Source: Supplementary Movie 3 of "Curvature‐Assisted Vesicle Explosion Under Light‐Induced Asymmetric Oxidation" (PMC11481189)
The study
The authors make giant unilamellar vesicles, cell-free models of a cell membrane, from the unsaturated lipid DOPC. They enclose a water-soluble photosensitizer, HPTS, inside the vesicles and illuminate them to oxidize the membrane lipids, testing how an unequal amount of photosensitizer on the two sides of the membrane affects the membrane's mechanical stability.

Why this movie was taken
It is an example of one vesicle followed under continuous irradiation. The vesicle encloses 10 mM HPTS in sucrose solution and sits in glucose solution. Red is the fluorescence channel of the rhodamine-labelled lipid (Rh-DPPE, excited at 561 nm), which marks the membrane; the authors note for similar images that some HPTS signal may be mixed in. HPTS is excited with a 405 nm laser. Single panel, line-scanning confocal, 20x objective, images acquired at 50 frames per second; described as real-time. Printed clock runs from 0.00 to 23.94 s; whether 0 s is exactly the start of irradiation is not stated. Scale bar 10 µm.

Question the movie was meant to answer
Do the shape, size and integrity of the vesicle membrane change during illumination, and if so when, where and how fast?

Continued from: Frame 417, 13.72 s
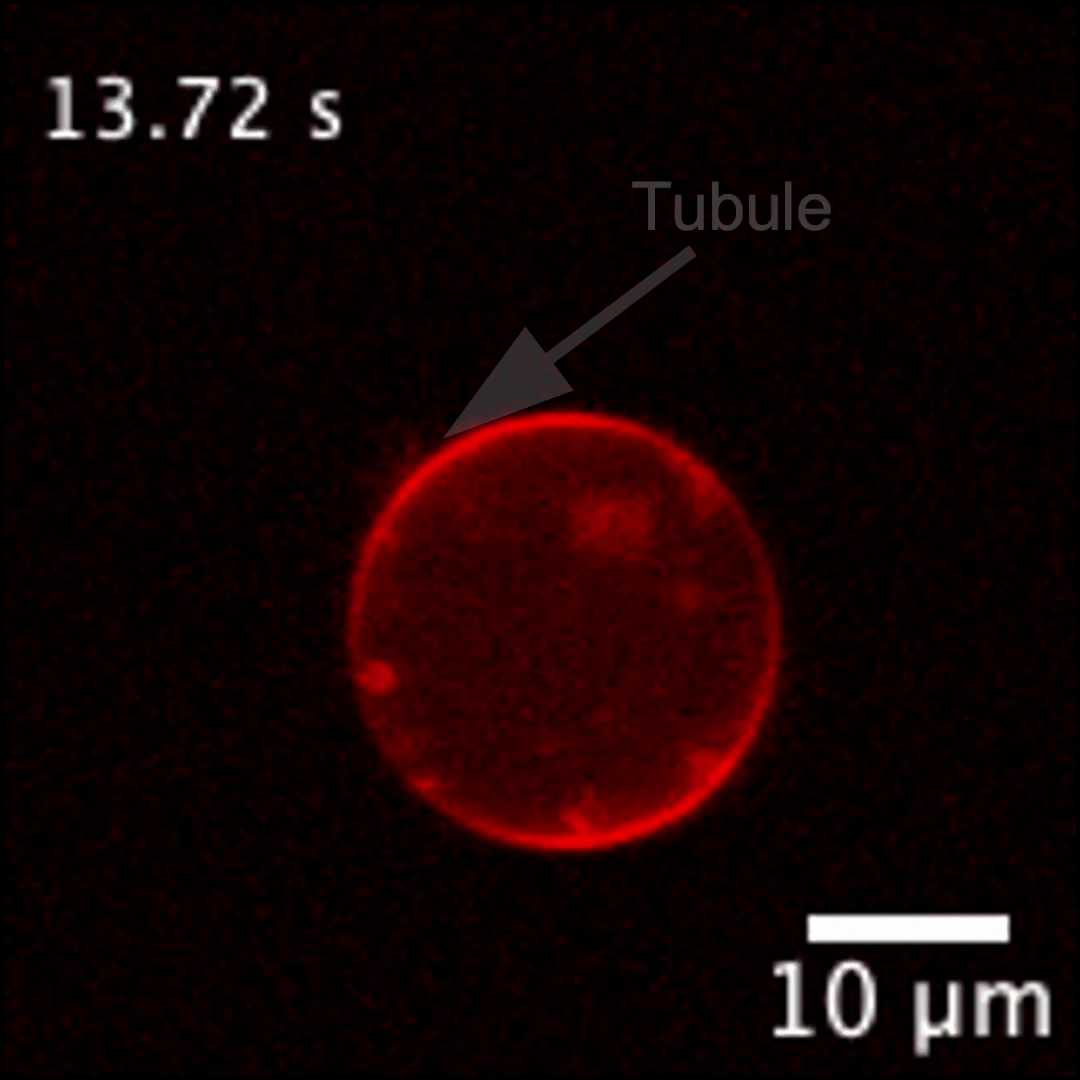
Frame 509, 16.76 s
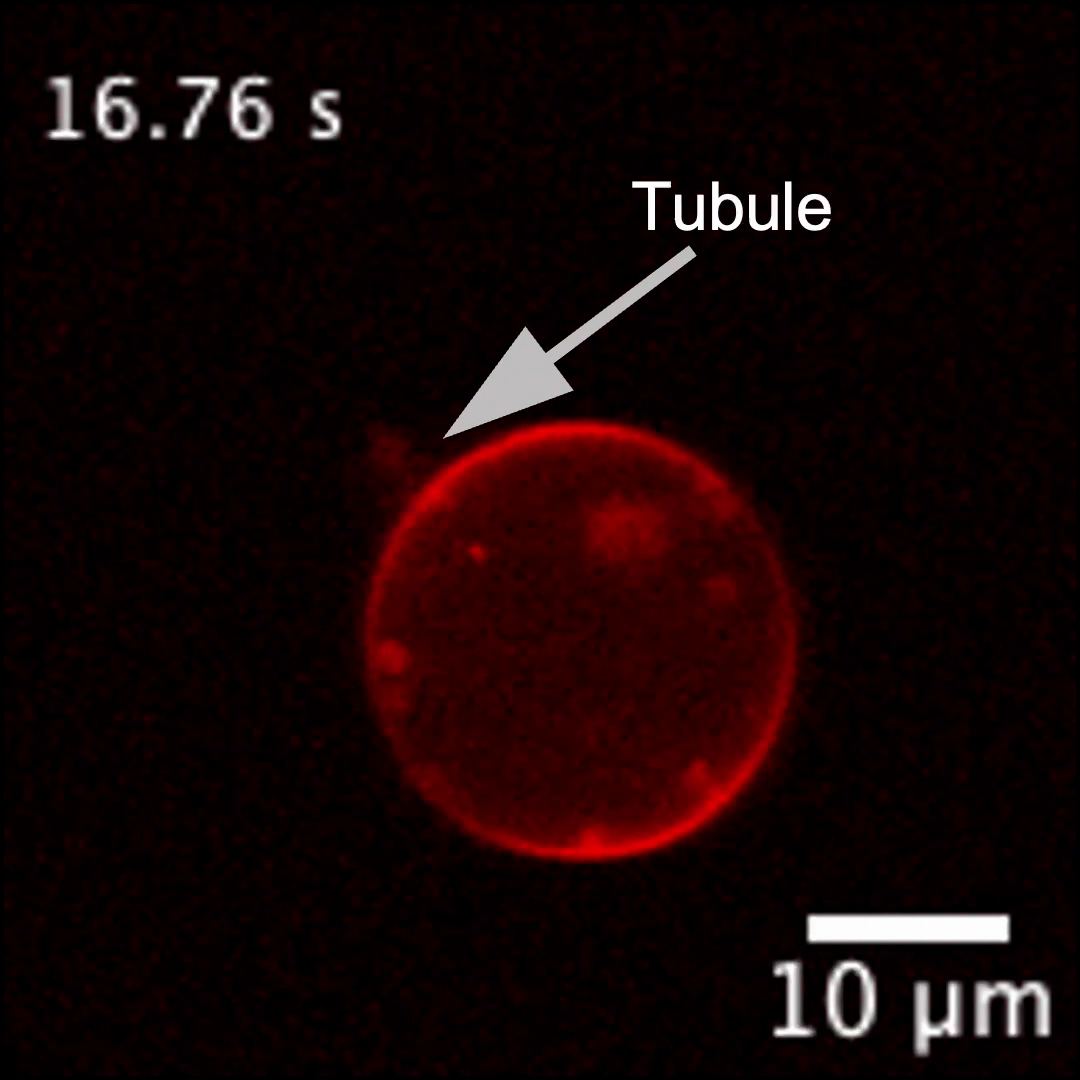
The vesicle now holds an outward membrane protrusion rather than a passing flicker: the faint Rh-DPPE signal stays beside the same stretch of bilayer throughout these 3 s, and its centre moves from about 1 to 3 µm beyond the contour. This supports the authors' tubule and weakens a brief refocusing effect. The protrusion looks like a diffuse patch, as a floppy tube thinner than the optical resolution would if it bent through the focal plane; its neck is not resolved, so continued attachment is inferred. It may be lengthening, but swinging into the section would look similar.

A tube that neither retracts nor rounds up probably means low tension and a preference for outward curvature, consistent with extra relative area in the outer leaflet. The parent bilayer pays little for it, staying closed at about 21.3 by 21.7 µm. Inside, a small lipid body becomes sharp some 4 µm from the membrane, probably moving into focus rather than newly budding.

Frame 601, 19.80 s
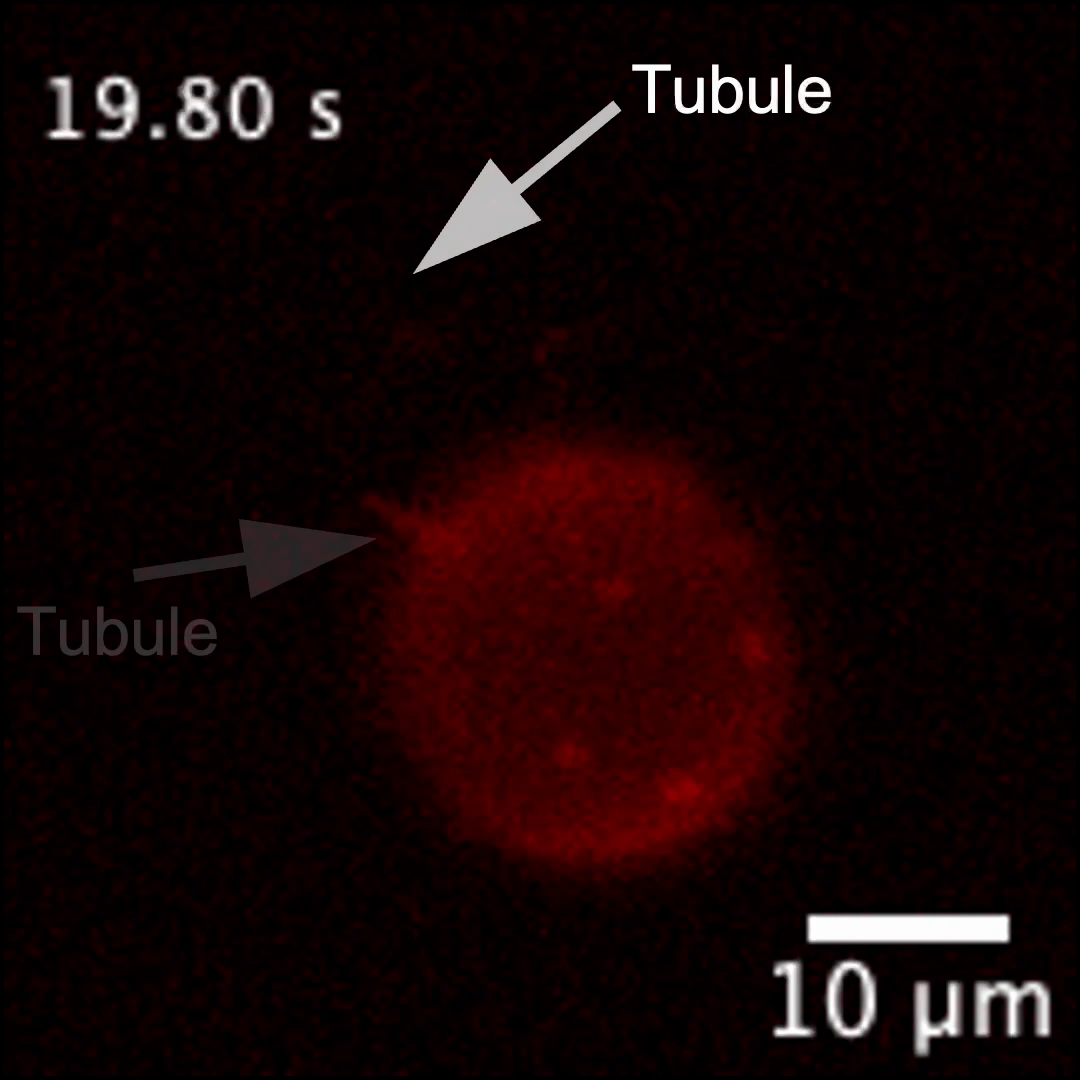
The vesicle now has outward membrane tubules that can be recognised as such. As the focus sweeps through other planes, a thin, wavy Rh-DPPE thread about 12 µm long appears some 5 µm beyond the bilayer from about 18.8 s, and a separate stub about 3 µm long projects from the contour. Sections near the equator up to 17.0 s show nothing at the thread's place, so it grew or swung into this plane in between. It bends from one moment to the next and breaks into fading pieces by 19.6 s as the focus moves on, as a floppy tube under little tension would. Its ends stay out of view, so it could be part of a long attached tube or a detached piece.

Even 12 µm of tube 100 nm wide would use only about 0.3% of the membrane. Accordingly, the parent vesicle is still closed and about 21.4 µm across when back near its equator at 18.7 s; its later blur is defocus, not rupture. The thread probably grew from oxidation-driven excess area, though the loss of focus hides its start. The deep diffuse patch comes into focus as a compact lipid body, confirming it was out-of-focus lipid.

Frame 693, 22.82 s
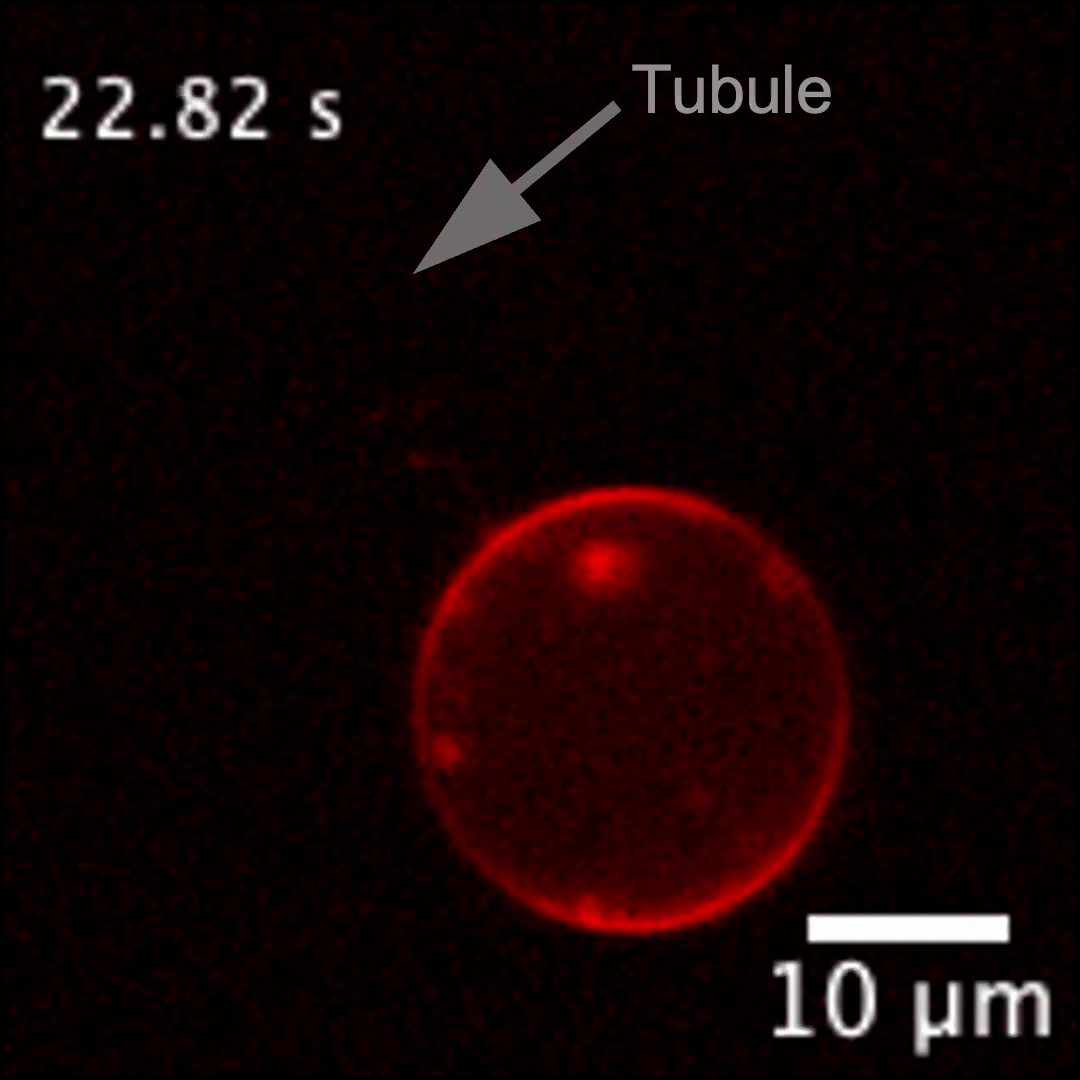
The vesicle has outer tubules of at least two kinds. One short tubule is rooted on the bilayer: its stub stands on the contour until about 20.6 s. As focus then returns near the equator, its outer piece lies apart, either out of the focal plane or broken off, while a bent segment still reaches the membrane at 20.84 s and a faint strand runs from it to a bright spot. Farther out, the wavy thread reappears, still continuous and about 12 µm long.

Between 20.6 and 21.8 s the gap between this thread and the bilayer widens from about 6 to 9.5 µm. The two move in opposite directions, the thread about 2 µm outward and the vesicle about 1.2 µm back, without the thread straightening or shortening, before it fades from focus. It is therefore probably detached, or joined only by slack, out-of-plane tubing; neither suggests a tense tether. The vesicle's drift also quickens, from about 0.25 µm/s for the first 16 s to between 1 and 2 µm/s, away from the tubules. The cause is not visible, but its steady size argues against a jet of escaping contents.

The parent bilayer stays smooth and closed, about 21.5 by 22.1 µm, so its probable oxidation has still produced no visible rupture. Membrane shed with a detached tubule would leave it with less spare area, and so possibly tenser. The large inner lipid body brightening about 4 µm from the membrane was already a diffuse patch, so it probably came into focus.

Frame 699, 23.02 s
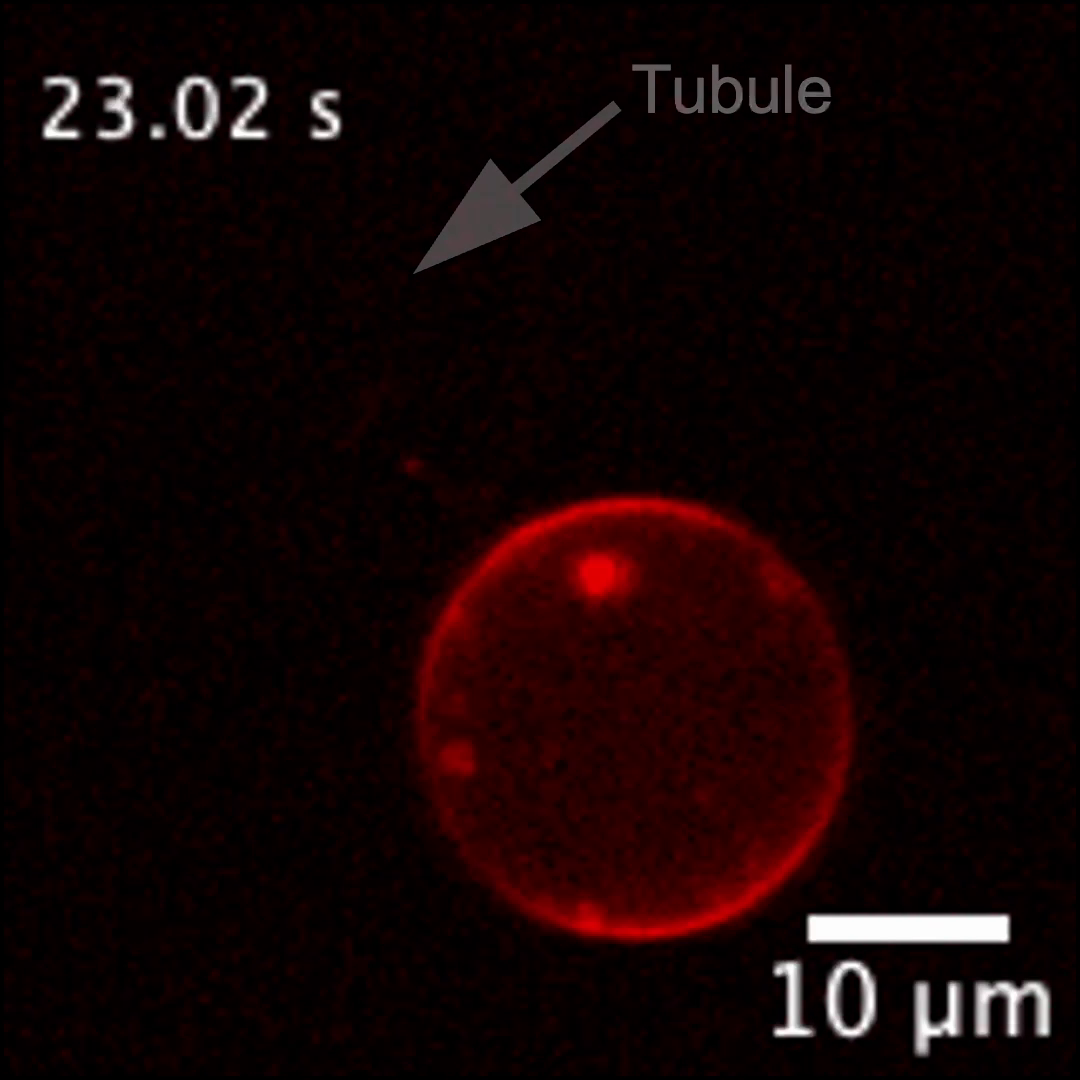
The vesicle does not measurably change over these 0.2 s. Its bilayer stays closed and smooth at about 21.5 by 22 µm while the whole body drifts roughly 0.4 µm, so the probable lipid oxidation is still not producing a visible opening or loss of area.

The outer tubule keeps writhing. Its fragments, about 5 to 6 µm from the membrane, change from short streaks to a faint hook and then mainly a spot within 0.2 s, as expected for a thermally bending tube under little tension that crosses the focal plane. At 22.90 s a very faint strand points back to a bright spot on the contour, hinting at attachment, but it is too brief and dim to settle the question.

Inside, the large lipid body sharpens, probably by moving further into focus. It and a smaller body near the membrane shift about 0.5 µm in different directions, consistent with Brownian motion of loosely held or free structures.

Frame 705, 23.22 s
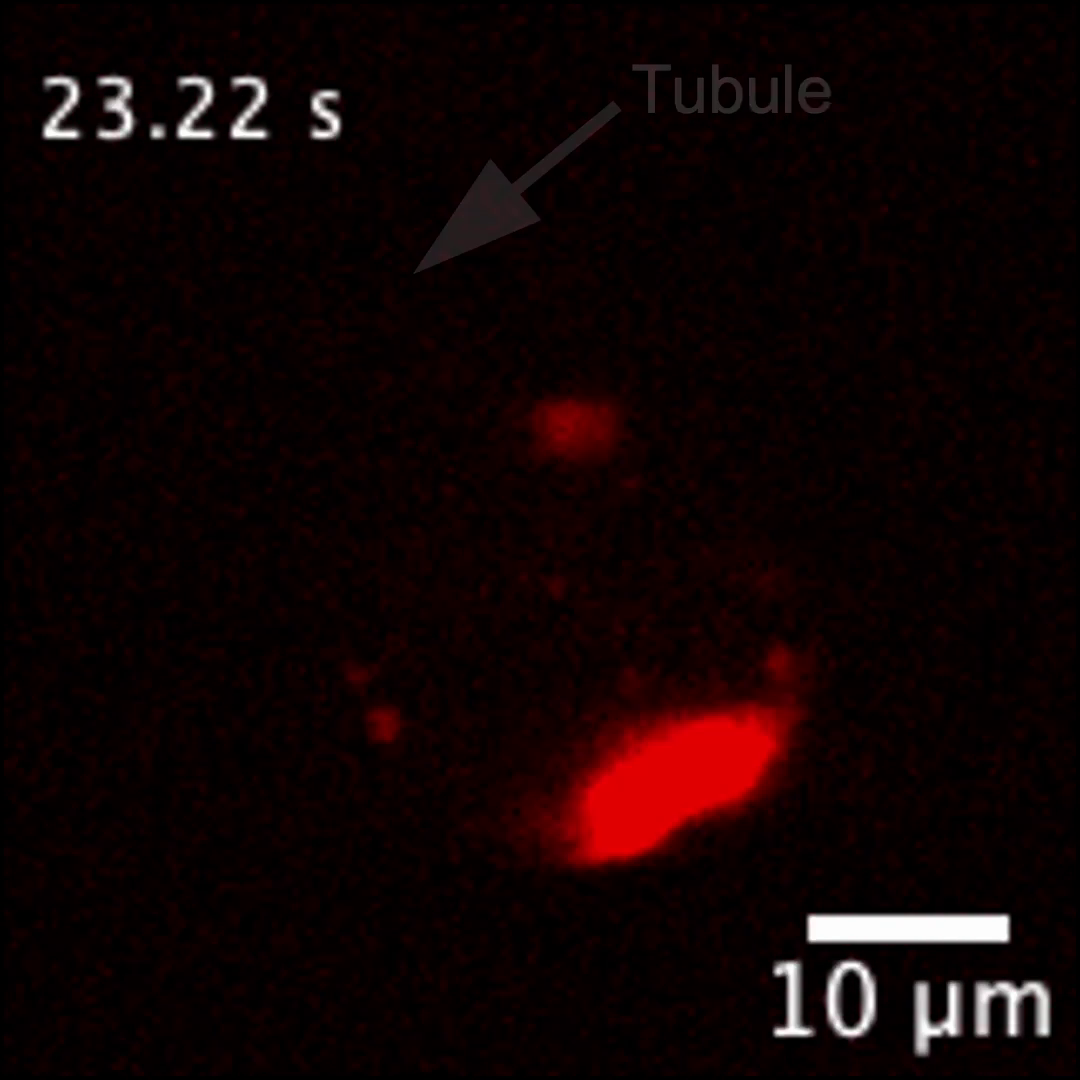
The vesicle bursts: its bilayer opens on the side facing the tubule, and the hole consumes nearly the whole shell within 0.2 s. The vesicle is closed at 23.02 s. By 23.10 s the gap is about 14 µm wide, and each rim then moves at roughly 120 µm/s, so the hole probably opened just after 23.02 s. The shell still covers roughly three quarters of its original area at 23.10 s but only about a quarter at 23.16 s. The contents pour out, carrying the large inner lipid body through the opening to about 7 µm from where it was.

The membrane gathers as it retreats: saturated Rh-DPPE masses thicken at both edges while the remaining cap stays thin, then merge into a clump about 11 by 5 µm opposite the opening. Pores in ordinary phosphatidylcholine bilayers usually reseal within about 50 ms through edge tension (PMC8188222). Losing spare area to tubules may have raised the tension enough to open this hole, but tension is released once a hole opens and cannot by itself drive total collapse. Stored curvature probably makes the edges roll, as in curling bursts of asymmetric polymersomes; the outward tubules favour an outward roll, though the thick rims still lie along the shell at 23.10 s and do not show its direction. Weakened edges drawing membrane into tubes, as in bursting charged vesicles (PMC8188222), remain possible.

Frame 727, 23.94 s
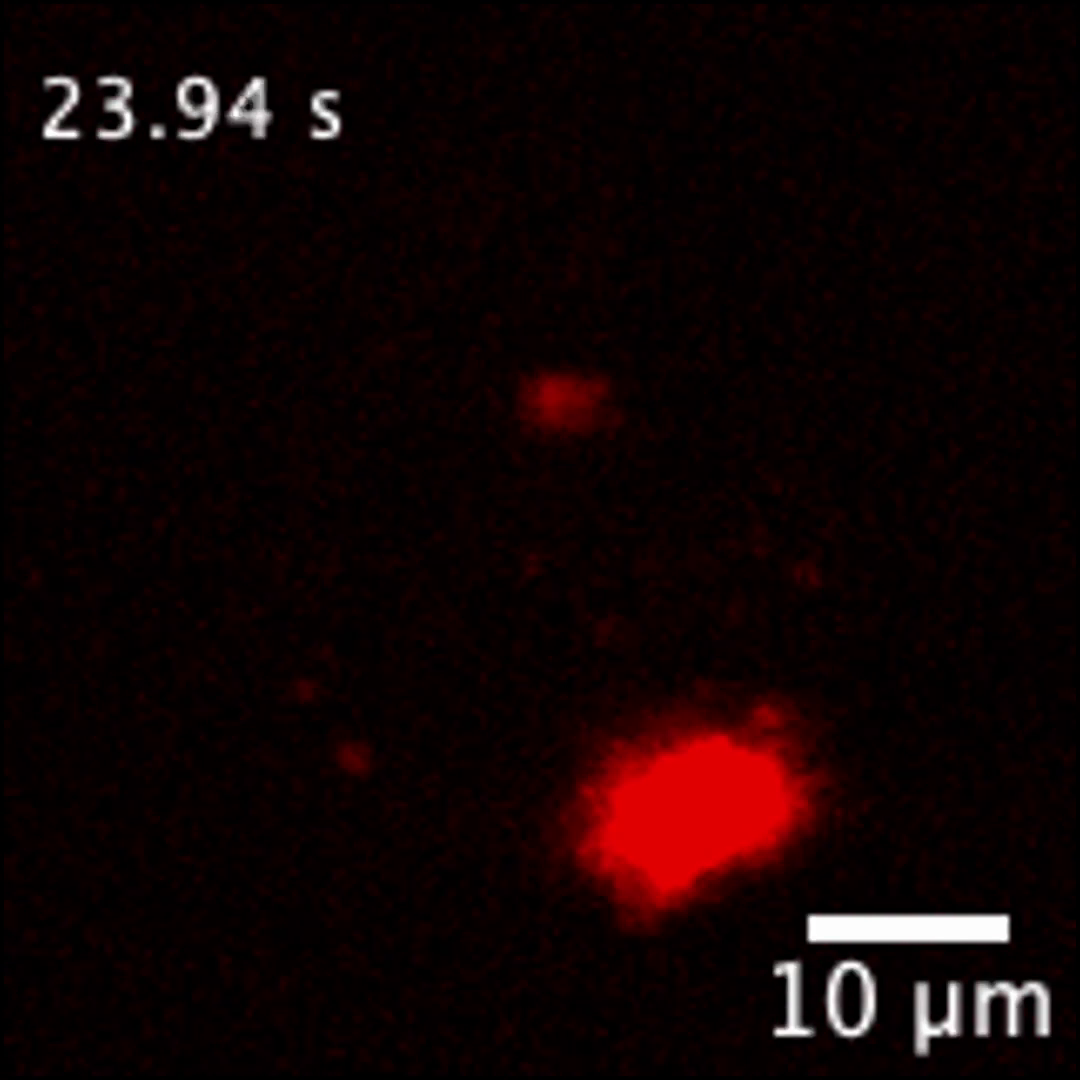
The burst has ended, and the bilayer does not reseal into a visible round vesicle. Its remains relax: the compact Rh-DPPE mass keeps its length of about 11 to 12 µm but thickens from roughly 6 to 8 µm, mostly by 23.62 s, and its edge becomes ragged. Tightly gathered bilayer is probably loosening as water re-enters between folds or layers, although rotation could also widen it in this section, and saturation hides any rolls or small vesicles within. The rough, dense remnant suits curling and crumpling better than simple opening and reclosure, but cannot prove which way the edges rolled.

The ejected inner lipid body and several faint fragments move away from the remnant, slowing as they go: the fragments travel at about 6 to 10 µm/s in the first 0.2 s and only 1.5 to 2 µm/s afterwards. Viscosity stops burst-driven flow within about a millisecond, so something must still push them. The push fades as the remnant's thickening slows, so unfolding membrane is a likely source, with denser sucrose spreading beneath the glucose as another. The remnant itself moves at about 2 to 3 µm/s, close to the intact vesicle's earlier drift in speed and direction, so much of its motion may be carried over from the surroundings.

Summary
This vesicle is a closed DOPC bilayer with HPTS inside. Excited HPTS probably makes singlet oxygen, which peroxidizes the lipid chains and so changes the membrane's area, curvature and cohesion. At 0.00 s the vesicle is intact, about 21 by 22 µm. By 0.06 s its lumen floods with signal, presumably as the 405 nm light comes on. The signal then fades, clearly from about 4.6 s, probably through bleaching, while the contour stays smooth. From about 11.8 to 12.9 s the vesicle elongates by about 2%, then rounds up by 13.5 s. From about 12.7 s faint membrane grows outside one stretch of contour, and from about 18.8 s thin, floppy tubules are recognisable, so the bilayer probably has slight excess area and a preference for outward curvature. A 12 µm thread then moves away as the vesicle drifts the other way, so it has probably detached. The vesicle is still closed at 23.02 s. A hole then opens on the side facing the tubules, and by 23.22 s the shell has collapsed, ejecting an inner lipid body. The dense remnant loosens until 23.94 s without resealing into a visible vesicle.

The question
The movie answers clearly for integrity: the membrane stays visibly closed for 23 s, then fails on the tubule-facing side within about 0.2 s (23.02 to 23.22 s). For shape it answers largely: a brief, slight elongation ends as outward membrane emerges from about 12.7 s in steady focus, and tubules are recognisable from about 18.8 s, though lost focus hides when the long thread formed. The larger early shape fluctuation of another 10 mM vesicle in the study is not seen here, although glare could hide small ones. For size, comparing 0.00, 6.12, 13.72 and 22.82 s shows no measurable net change before bursting; the early apparent swelling was probably glare. One vesicle, without a dye-free or symmetric-dye control, cannot show that oxidation or its asymmetry caused the burst, nor exclude leakage through invisible pores.

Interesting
First, the tubules point outward although HPTS is inside. The outer leaflet may gain relative area, through crossing singlet oxygen, lipid redistribution or changed dye binding. I am confident of the direction, unsure of the cause. Placing HPTS outside or on both sides, with fast z-stacks, would test it.

Second, the rims move at about 120 µm/s each and leave a dense clump, whereas pores in ordinary phosphatidylcholine vesicles close within about 50 ms (PMC8188222). In the study's 15 mM example, a vesicle that also formed a tubule opened a pore, expelled lipid and resealed as a smaller sphere. Stored curvature may roll the edges here, as the authors' caption ("curling mode") says; collapse is certain, curling moderately likely, and the roll's direction unresolved. Faster, unsaturated imaging could resolve the rims, and symmetric HPTS should reduce curling if asymmetry drives it.

Third, the burst comes after most luminal signal has faded and after tubules form. Losing spare area to tubules may raise tension, as the authors' model proposes, while accumulated damage such as chain cleavage may weaken the bilayer; in other work, truncated lipids permeabilize membranes more than hydroperoxides do (PMC11603768). The order is clear, but the cause is a guess. Measuring tension or contour fluctuations between budding and bursting, stopping the light at different times and tracking an inert enclosed dye would separate tension, stored damage and leakage.

